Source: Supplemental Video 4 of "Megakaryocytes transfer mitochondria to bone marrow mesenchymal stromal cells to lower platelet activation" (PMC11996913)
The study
The authors ask whether megakaryocytes (MKs, the cells that produce platelets) and bone marrow mesenchymal stromal cells (MSCs) exchange mitochondria, and whether this matters for platelet activation, in health and in sickle cell disease. They use mouse and human cocultures and mouse transplants.

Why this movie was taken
It is the healthy-donor human coculture, to be compared with similar films using MSCs from a sickle cell patient, hemin-treated MSCs or MSCs with connexin 43 inhibited. MKs derived from human cord blood CD34+ cells were pre-labelled with the mitochondrial dye Mito Live Orange, then cocultured with unlabelled bone marrow MSCs from a healthy donor. The single displayed colour, magenta, is taken to be this dye. Live confocal imaging, 63x oil objective, deconvolved; one image every 30 s for about 3 h (clock at top right, h:min:s). The large panel is the XY view of the full field; the narrow panels below and at right are side views (XZ and YZ). Scale bar 10 µm.

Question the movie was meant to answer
Where is the MK-derived mitochondrial label found in the coculture, and does its distribution change over time?

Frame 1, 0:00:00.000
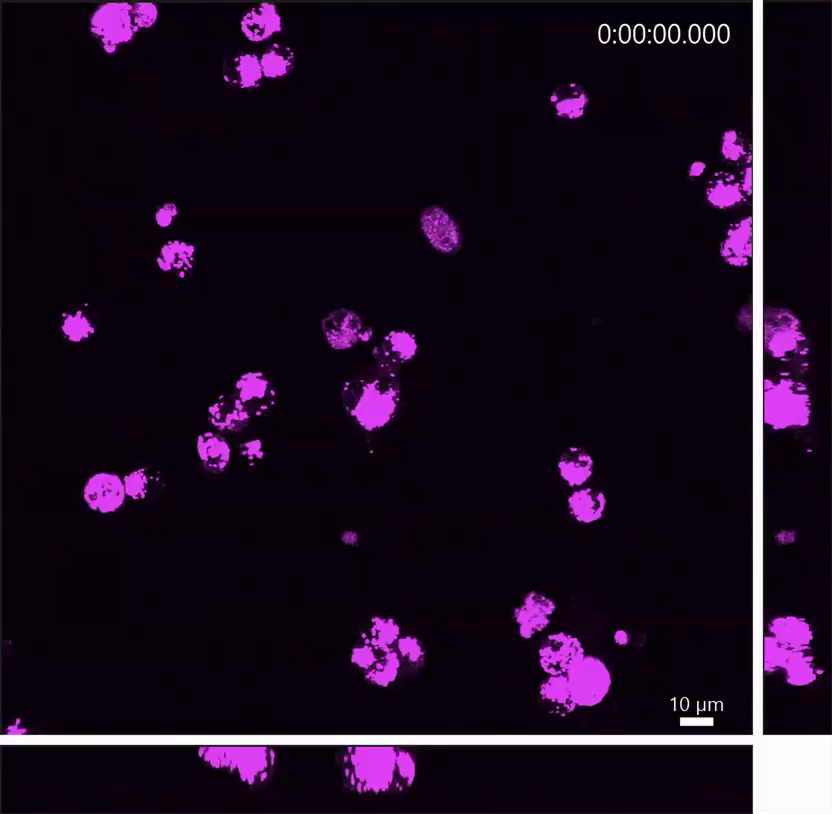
Megakaryocytes mature in the bone marrow beside stromal cells, build up a large mitochondrial store, and pack some of it into the platelets they shed. In other systems stromal cells trade mitochondria with blood cells through contacts, thin tubes or vesicles, and connexin 43 is often implicated. Here only the megakaryocytes carried dye into the coculture, so label appearing inside a spread, initially dark stromal cell would suggest export of mitochondria, although leaked dye could mimic it.

At the start, the label sits almost entirely in compact, rounded cells, alone or in small clusters, which fits donor megakaryocytes. Most are about 10–15 µm across, small as cord blood-derived megakaryocytes typically are. Their mitochondria form dense clumps and granules around unlabelled areas, probably nuclei; signal saturation hides individual organelles in the brightest cells. One cell is filled almost uniformly, and a dim, finely speckled oval stands apart; these may be stressed cells or cells that handled the dye differently. Bodies of a few micrometres could be cell fragments or platelet-like particles.

The stromal cells are unlabelled, so they cannot be located, and no labelled mitochondria outline a broad, spread cell. This is the baseline: the label is still mostly with its presumed donors, and no transfer can be inferred yet.

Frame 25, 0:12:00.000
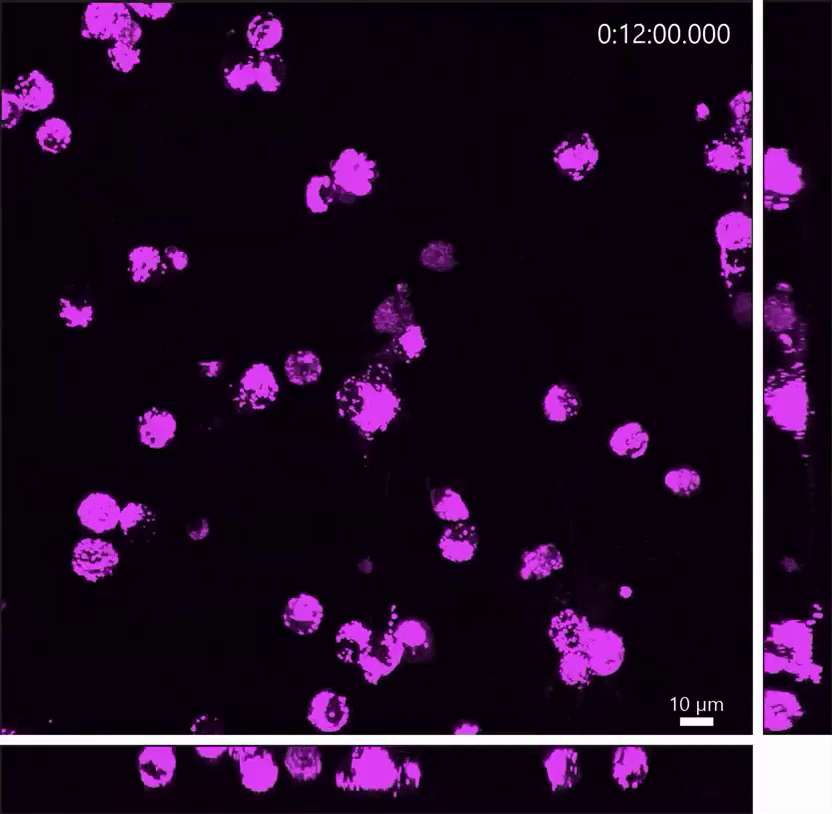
The megakaryocytes are still settling and only loosely attached. Whole labelled cells turn up in the middle of the field within two minutes, too fast for division, and probably sink in from the medium. Others shift or separate, and two cells of the left-of-centre group are gone by 8 min. The rise in labelled cells therefore reflects arrivals, not dye spreading into stroma.

Within the donors, mitochondria are being rearranged. The large central cell now has more separate granules around its dense core, and in the last few minutes a short row of granules has appeared beyond the lower cluster. A cell at the field's edge also has granules strung out beside it. These could be mitochondria carried into protrusions, perhaps along microtubules, or organelles in an overlapping cell. Very faint threads and specks near the central cells might be label on thin processes or in stromal cells, but they are too weak to assign. Most label remains in rounded cells, and no transfer is established.

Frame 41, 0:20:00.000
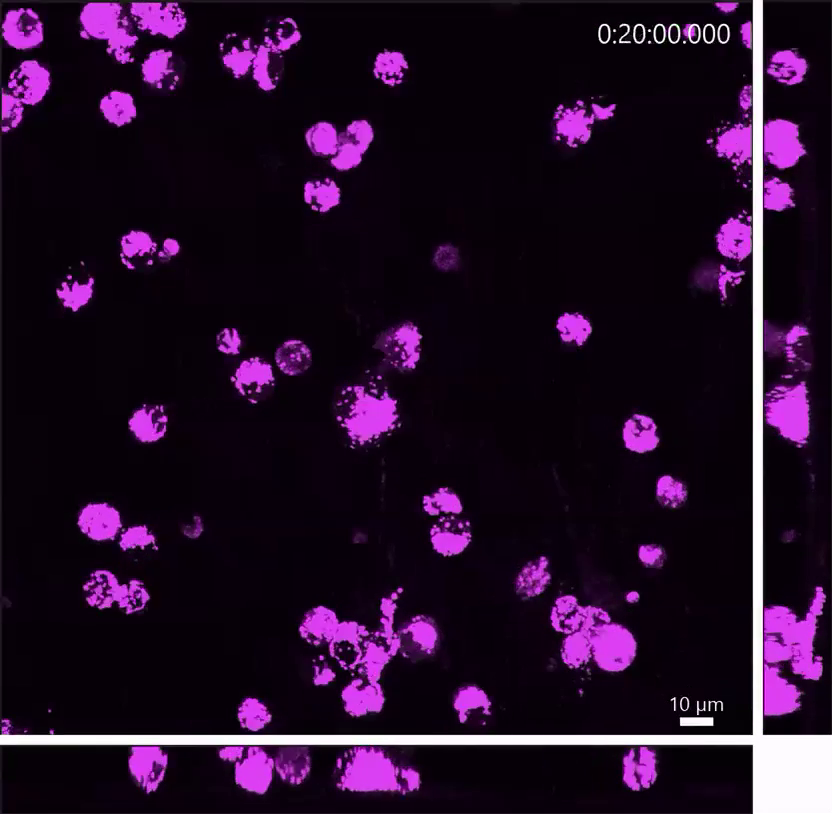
The megakaryocytes now differ in how firmly they are held. The large central cell stays put, and in side view its label broadens toward one flat plane, probably the adherent stromal layer, which suggests it has attached and is spreading. Others roam: one on the far side of the central cell moves about 20 µm in 8 min, and three cells join the lower cluster from different directions. Mixed directions argue against simple flow and favour crawling or loose rolling.

In that cluster, the short row of granules has filled in to a nearly continuous, beaded process roughly 15–20 µm long. This supports mitochondria entering a protrusion, although an elongated cell pressed among the others could look similar. Side views place it near the same plane.

The faint threads below the central cell persist in place and lie near that plane, so they are more likely attached processes or stromal structures than drifting specks. They barely brighten, and transfer remains unproven.

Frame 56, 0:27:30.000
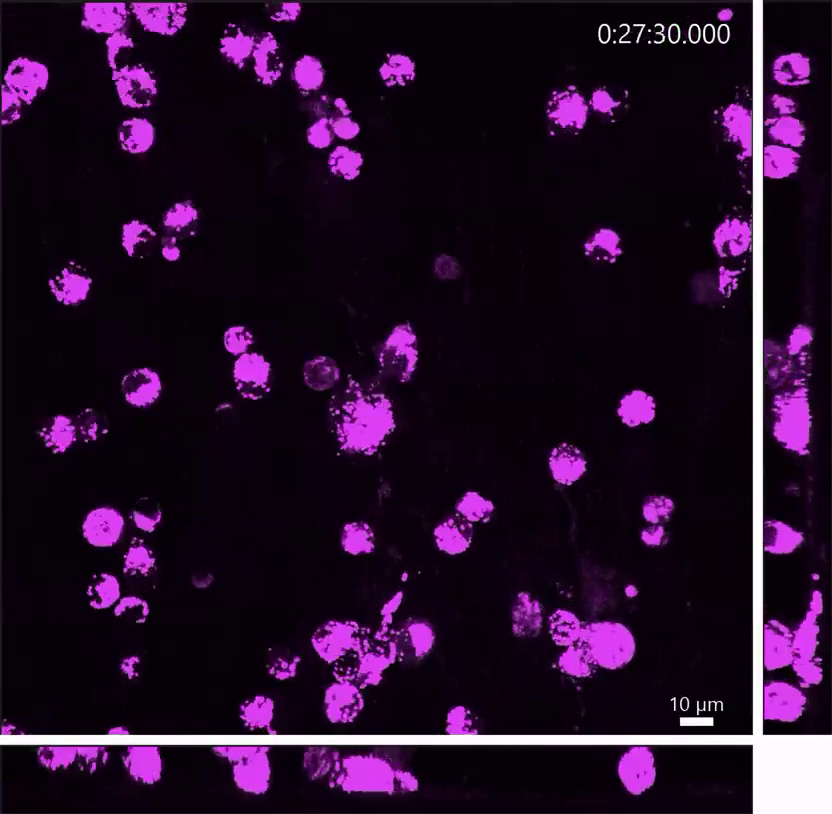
The cluster near the lower edge gives the clearest sign of mitochondria moving outward within a process. Its labelled process first drew out into a straight, nearly continuous rod. From about 25 min a distal granule separated ahead of the tip, and the rod has since partly lost continuity with the cell mass. The leading label advanced only about 4–5 µm in 7.5 min, far slower than motor-driven mitochondria usually run, so the process itself is probably lengthening and spacing out its cargo. It could be a bridge toward stroma or an early proplatelet, which also carries mitochondria; an unseen membrane may still enclose the granule.

The large central megakaryocyte has scattered more granules around its core and looks lower in side view, supporting attachment and spreading. Other cells remain mobile: one travels about 25 µm, and a newcomer moves about 17 µm before stopping.

A faint, diffuse patch persists beside the lower cluster at right. Stromal label is possible, but its brightness barely exceeds frame-to-frame variation, so transfer remains unproven.

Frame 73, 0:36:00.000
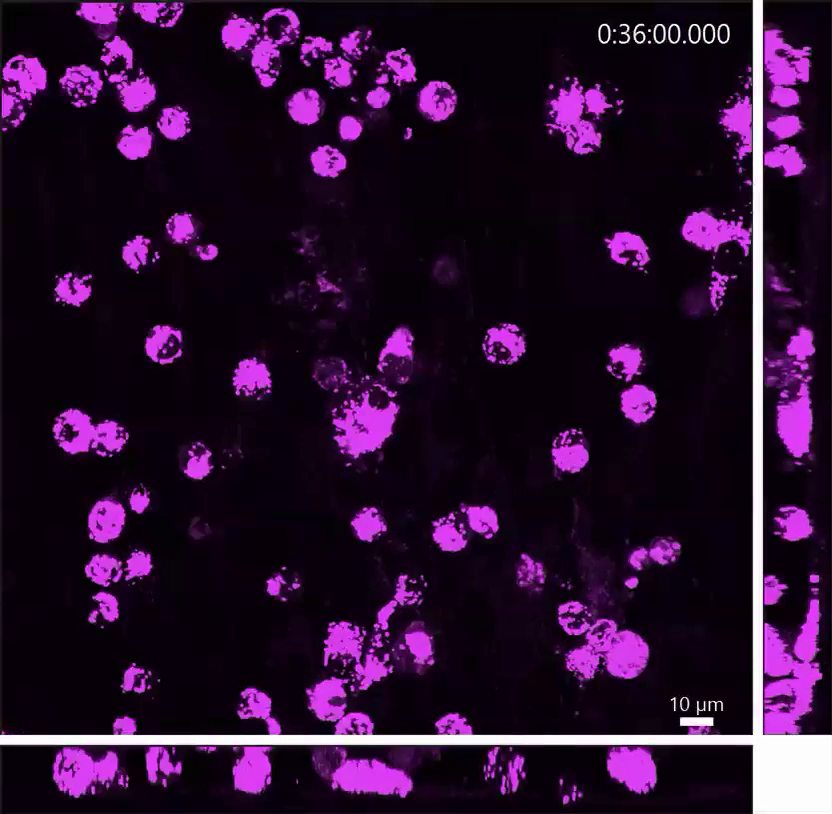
Megakaryocytes are still arriving from the medium, now more directly shown: a cell right of the central megakaryocyte first appears as specks high in side view, then fills in as a rounded, granular cell within about 4 min.

A new dim patch of irregular granules and partial rings, roughly 20–25 µm across, appears between 29:00 and 30:30 up-field of the central cell and stays. It could pass for a stromal cell receiving mitochondria, but its abrupt onset and position mostly above the adherent plane favour a settling damaged cell or its debris.

The central megakaryocyte remains anchored and broad-based. Its mitochondria now surround a round unlabelled space, perhaps a nuclear lobe or vacuole.

The lower cluster's process persists near the plane. A granular cell now overlies its tip but lies higher in side view, so it is probably a neighbour that moved in, not a recipient filling with dye. The faint patch at lower right changes little. Transfer remains unproven.

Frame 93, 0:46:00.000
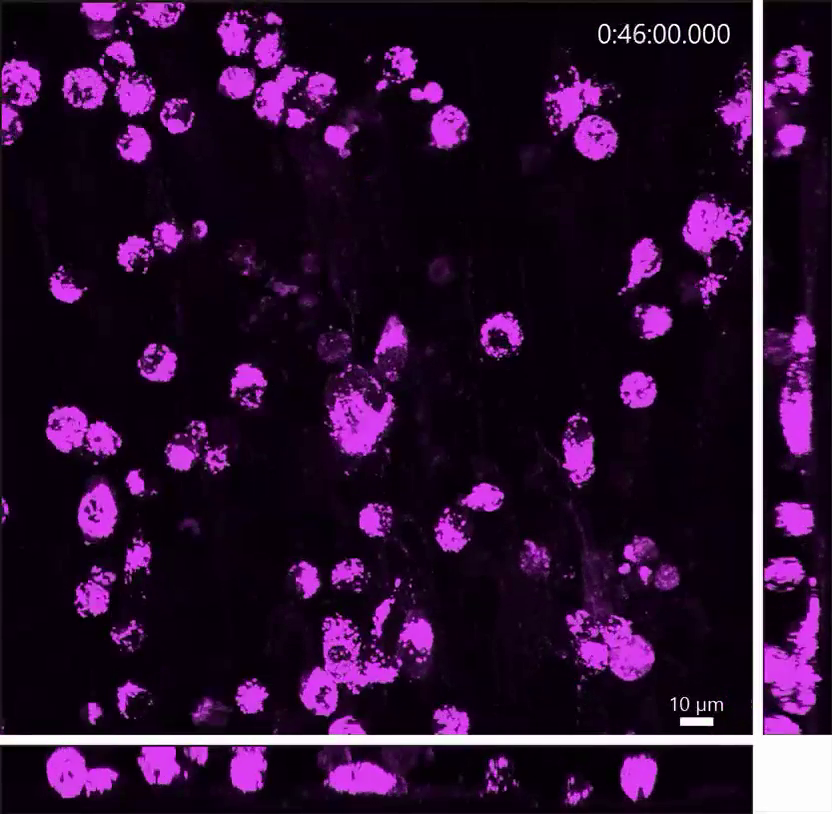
Several megakaryocytes are moving from loose settling to attachment and polarised shape change. The cell up-field of the lower-right cluster goes from round to an oval, and another toward the right edge trails a granular tail, as crawling cells do. The central megakaryocyte lengthens, its mitochondria packed at one end with scattered granules at the other, so its organelles are being redistributed within the cell.

The granular neighbour has left the lower cluster's process, confirming that it was not a recipient. The process stays near the adherent plane, its label now a short rod with specks ahead of the tip. The up-field debris patch drifts more than 10 µm and briefly vanishes, supporting loose material.

The faint lower-right patch now looks more like part of a spread cell, with a broad base beside the megakaryocytes tapering into a thin thread. Side view also hints at weak label along the adherent plane. This is the best candidate so far for stromal label, but leaked dye or a thin megakaryocyte process could look the same.

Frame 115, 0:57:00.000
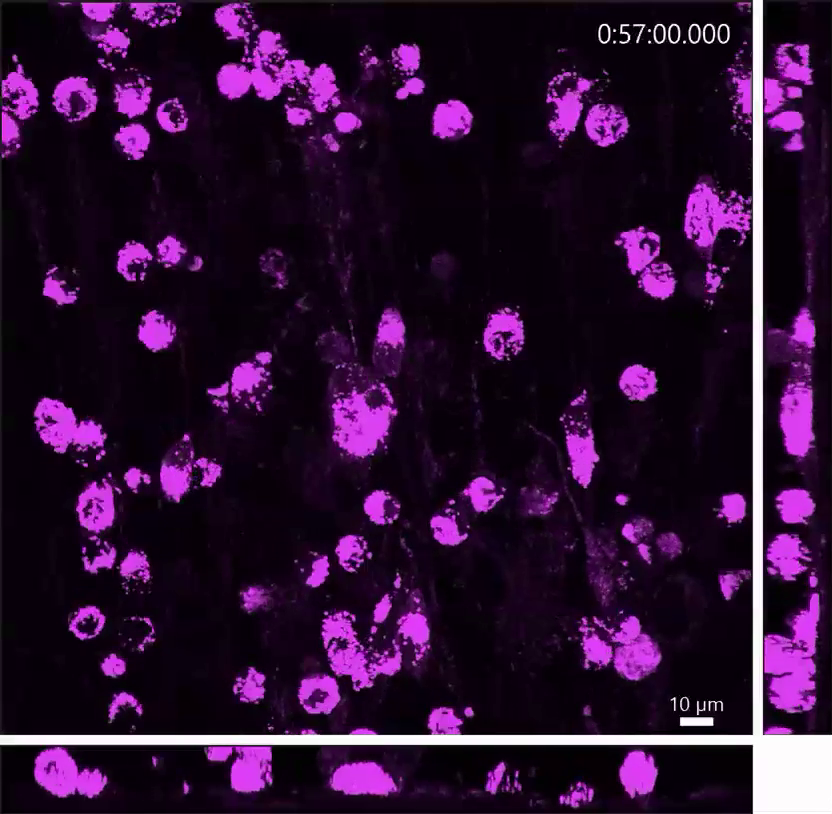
Weak label is now easier to see in the stromal layer. The lower-right patch has resolved into a slender spindle, separate from the megakaryocytes that overlapped its base, with a speckled process tens of micrometres long curving past the oval megakaryocyte. This shape fits a spread stromal cell better than a megakaryocyte process. A fine row of granules also runs up-field from the central megakaryocyte, and side view shows a stronger line along the adherent plane. Nearby dim, rounded bodies do not brighten, and the evenly filled donor in the lower-right cluster starts to lose its uniform saturation, so a simple display change is unlikely. That donor could be losing dye, bleaching or deteriorating. Granules in stroma would fit imported mitochondria; leaked dye staining the stroma's own mitochondria would look similar, and no granule is seen crossing over.

The central megakaryocyte has spread to about twice the labelled footprint it had at the start. At left, a megakaryocyte becomes oval, with mitochondria packed at one end. Below it, one mass becomes two cells, probably overlapping neighbours parting rather than dividing. The tailed crawler at right has shortened beside a neighbour that moved about 12 µm to meet it.

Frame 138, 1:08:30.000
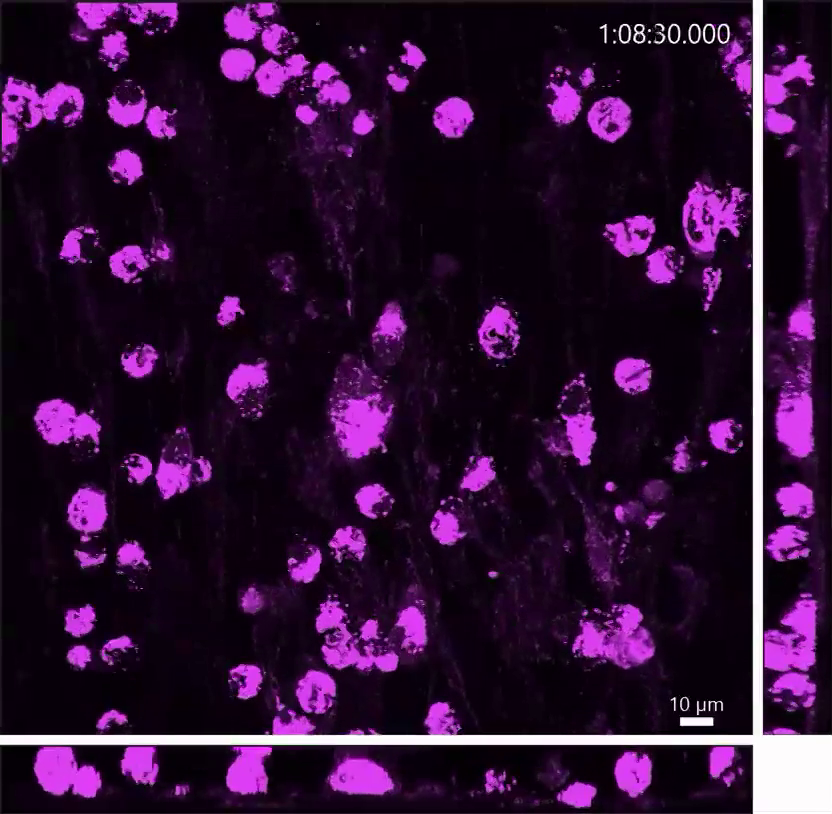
The stromal layer now carries weak label in several places, and its architecture is emerging. Up-field of the central megakaryocyte, a broad, finely speckled sheet beneath the upper cluster tapers into a thread pointing at that cell. This corrects my last reading: the granule row is more likely the narrow end of a spread stromal cell than a process from the megakaryocyte. Other faint, roughly parallel strands appear below it and at left, and side view keeps the signal at the adherent plane. Label in many stromal cells at once could mean widespread low-level transfer, but leaked dye would produce it too.

Attached megakaryocytes stretch along these strands, perhaps guided by the stroma. In the central, left and right oval cells, mitochondria pack at one end, leaving the other sparsely granular. The lower cluster's rod persisted to about 1:06 but is now short or hidden, suggesting retraction rather than a stable bridge. A small labelled body left one megakaryocyte's flank, elongated, then rounded about 20 µm away, probably a crawling small cell.

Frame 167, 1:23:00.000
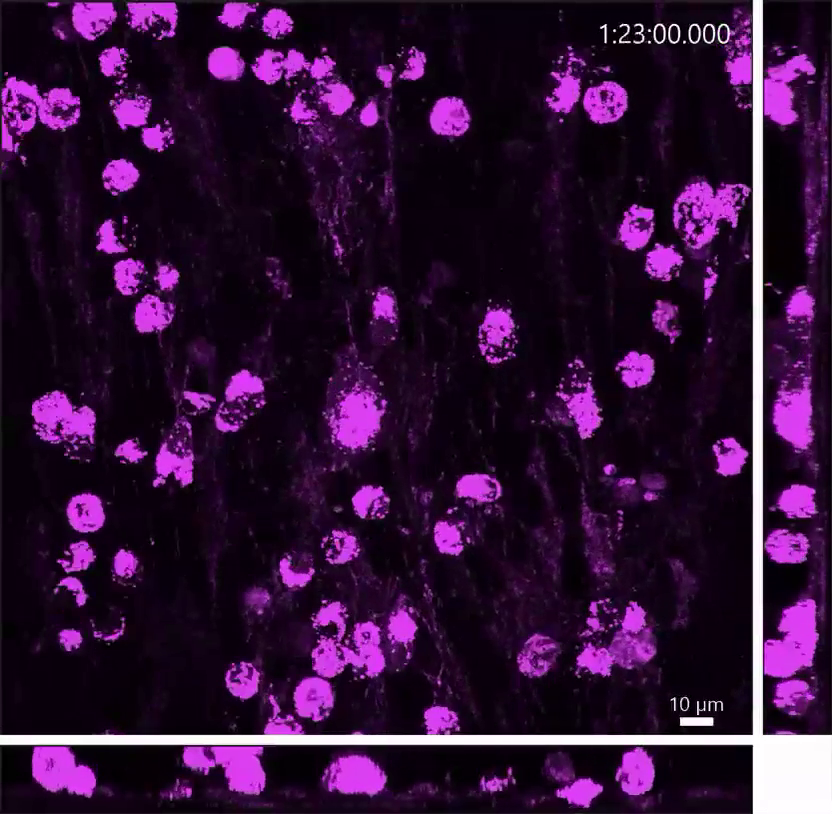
Label continues to build in the stromal layer, and now resolves into fine threads and granules that look like the mitochondria of spread cells. The sheet up-field of the central megakaryocyte shows it best, and from about 1:16 a strand of about 40 µm also becomes clear below a small labelled cell beside the upper cluster. Both side views keep this signal at the adherent plane. The dim rounded bodies do not brighten, and the once evenly filled donor in the lower-right cluster fades until almost none of it is saturated, so higher display gain is unlikely. Its fading could be dye loss, bleaching or cell damage. The stromal rise is gradual and includes strands far from any visible megakaryocyte contact, which suits leaked dye staining stromal mitochondria at least as well as local organelle delivery; no crossing is seen.

The central and left megakaryocytes taper toward thin stromal threads, their mitochondria still packed at the opposite end, suggesting stable polarity. The central one has stopped spreading: its labelled footprint shrinks by roughly a tenth and it stands taller in side view. Smaller cells keep roaming: one moves about 25–30 µm to the neighbouring oval megakaryocyte by 1:16, then flattens beside it. A dimmer cell with thread-like mitochondria appears left of the lower-right cluster around 1:18, probably another arrival.

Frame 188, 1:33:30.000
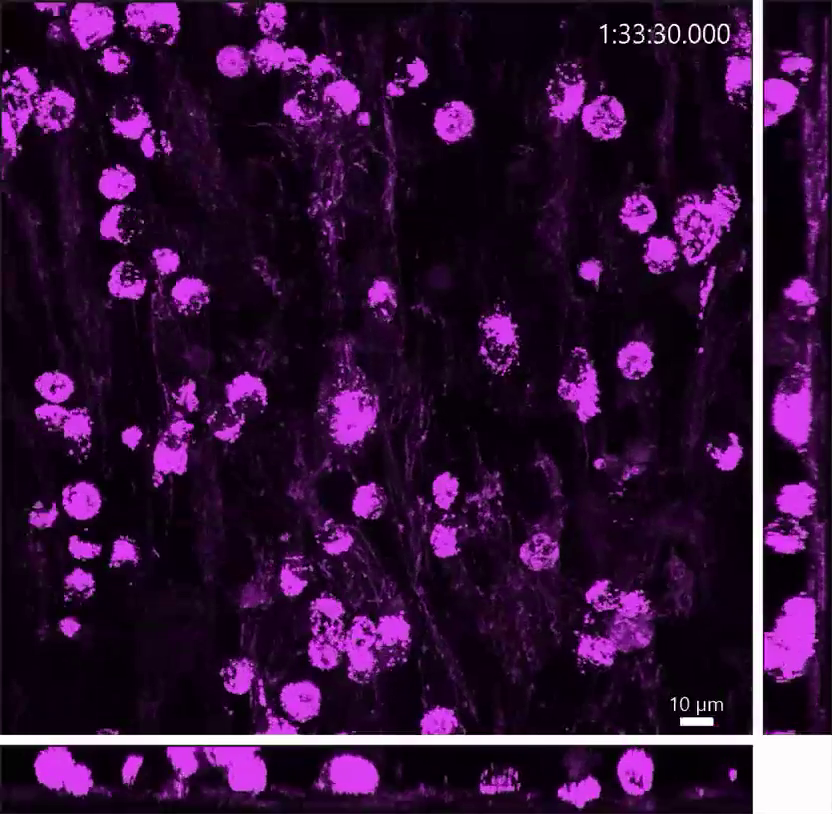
Fine threads and granules in the stromal layer are becoming clearer, most visibly as a fan beside the lower cluster and a mesh between it and the lower-right cluster. Their branching resembles a spread cell's mitochondrial network. The side-view signal remains at the adherent plane, and many cells are labelled at once, so leaked dye remains a strong alternative.

One site is more local. Right of the central megakaryocyte, an oval donor shifts about 10 µm away by 1:28, leaving in view a granular patch brighter than most stroma. Granules of this patch already showed beside the donor at 1:23, before it moved, so its departure mainly uncovered label that was there. That label could be stromal, or material the donor deposited earlier; no crossing is seen.

The central megakaryocyte keeps its site, but its labelled footprint goes on shrinking, so its earlier spreading is reversing. The lower-right spindle is no longer distinct in its old place, so my stromal assignment there is less secure. The dimmer cell with thread-like mitochondria travels about 30 µm up-field by 1:30, then stops, confirming a mobile cell. Near the upper-right cluster, a short labelled rod lengthens to about 15 µm, perhaps a proplatelet-like process or crawling cell; the speck beyond its tip does not move with it.

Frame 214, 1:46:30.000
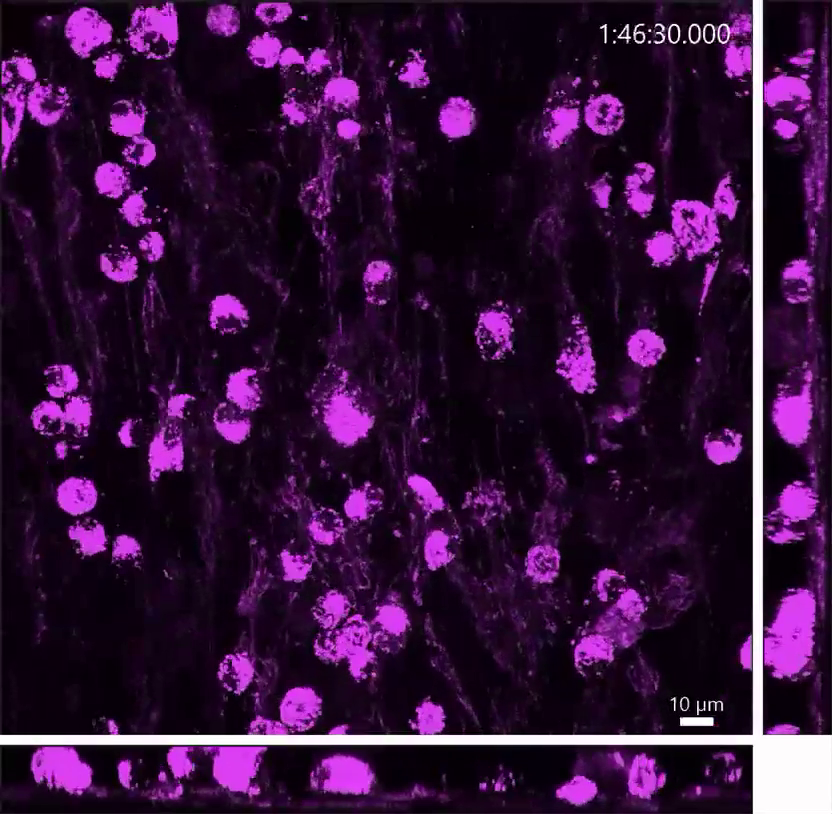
The stromal layer keeps its label and shows more of a mitochondria-like network. Fine, forked threads sharpen between about 1:40 and 1:46 below the small megakaryocytes at left. One donor crawled about 12 µm off this area by 1:40, so part of this is uncovering. Parallel strands at far left, away from most donors, also become clearer, which still suits leaked dye as well as transfer.

The granular patch right of the central megakaryocyte remains after its donor left, so it is not a passing cell, but its origin stays open. Above the left oval megakaryocyte, a small cell moves about 9 µm away by 1:38 and later returns. Labelled strands briefly span the gap; they could be tethers or stroma beneath, and no granule is seen crossing.

The rod beside the upper-right cluster has held its place for 13 min and now tapers, favouring an anchored process over a crawling cell. Nearby, a small cell travels about 24 µm by 1:40, near 4 µm/min, consistent with active crawling.

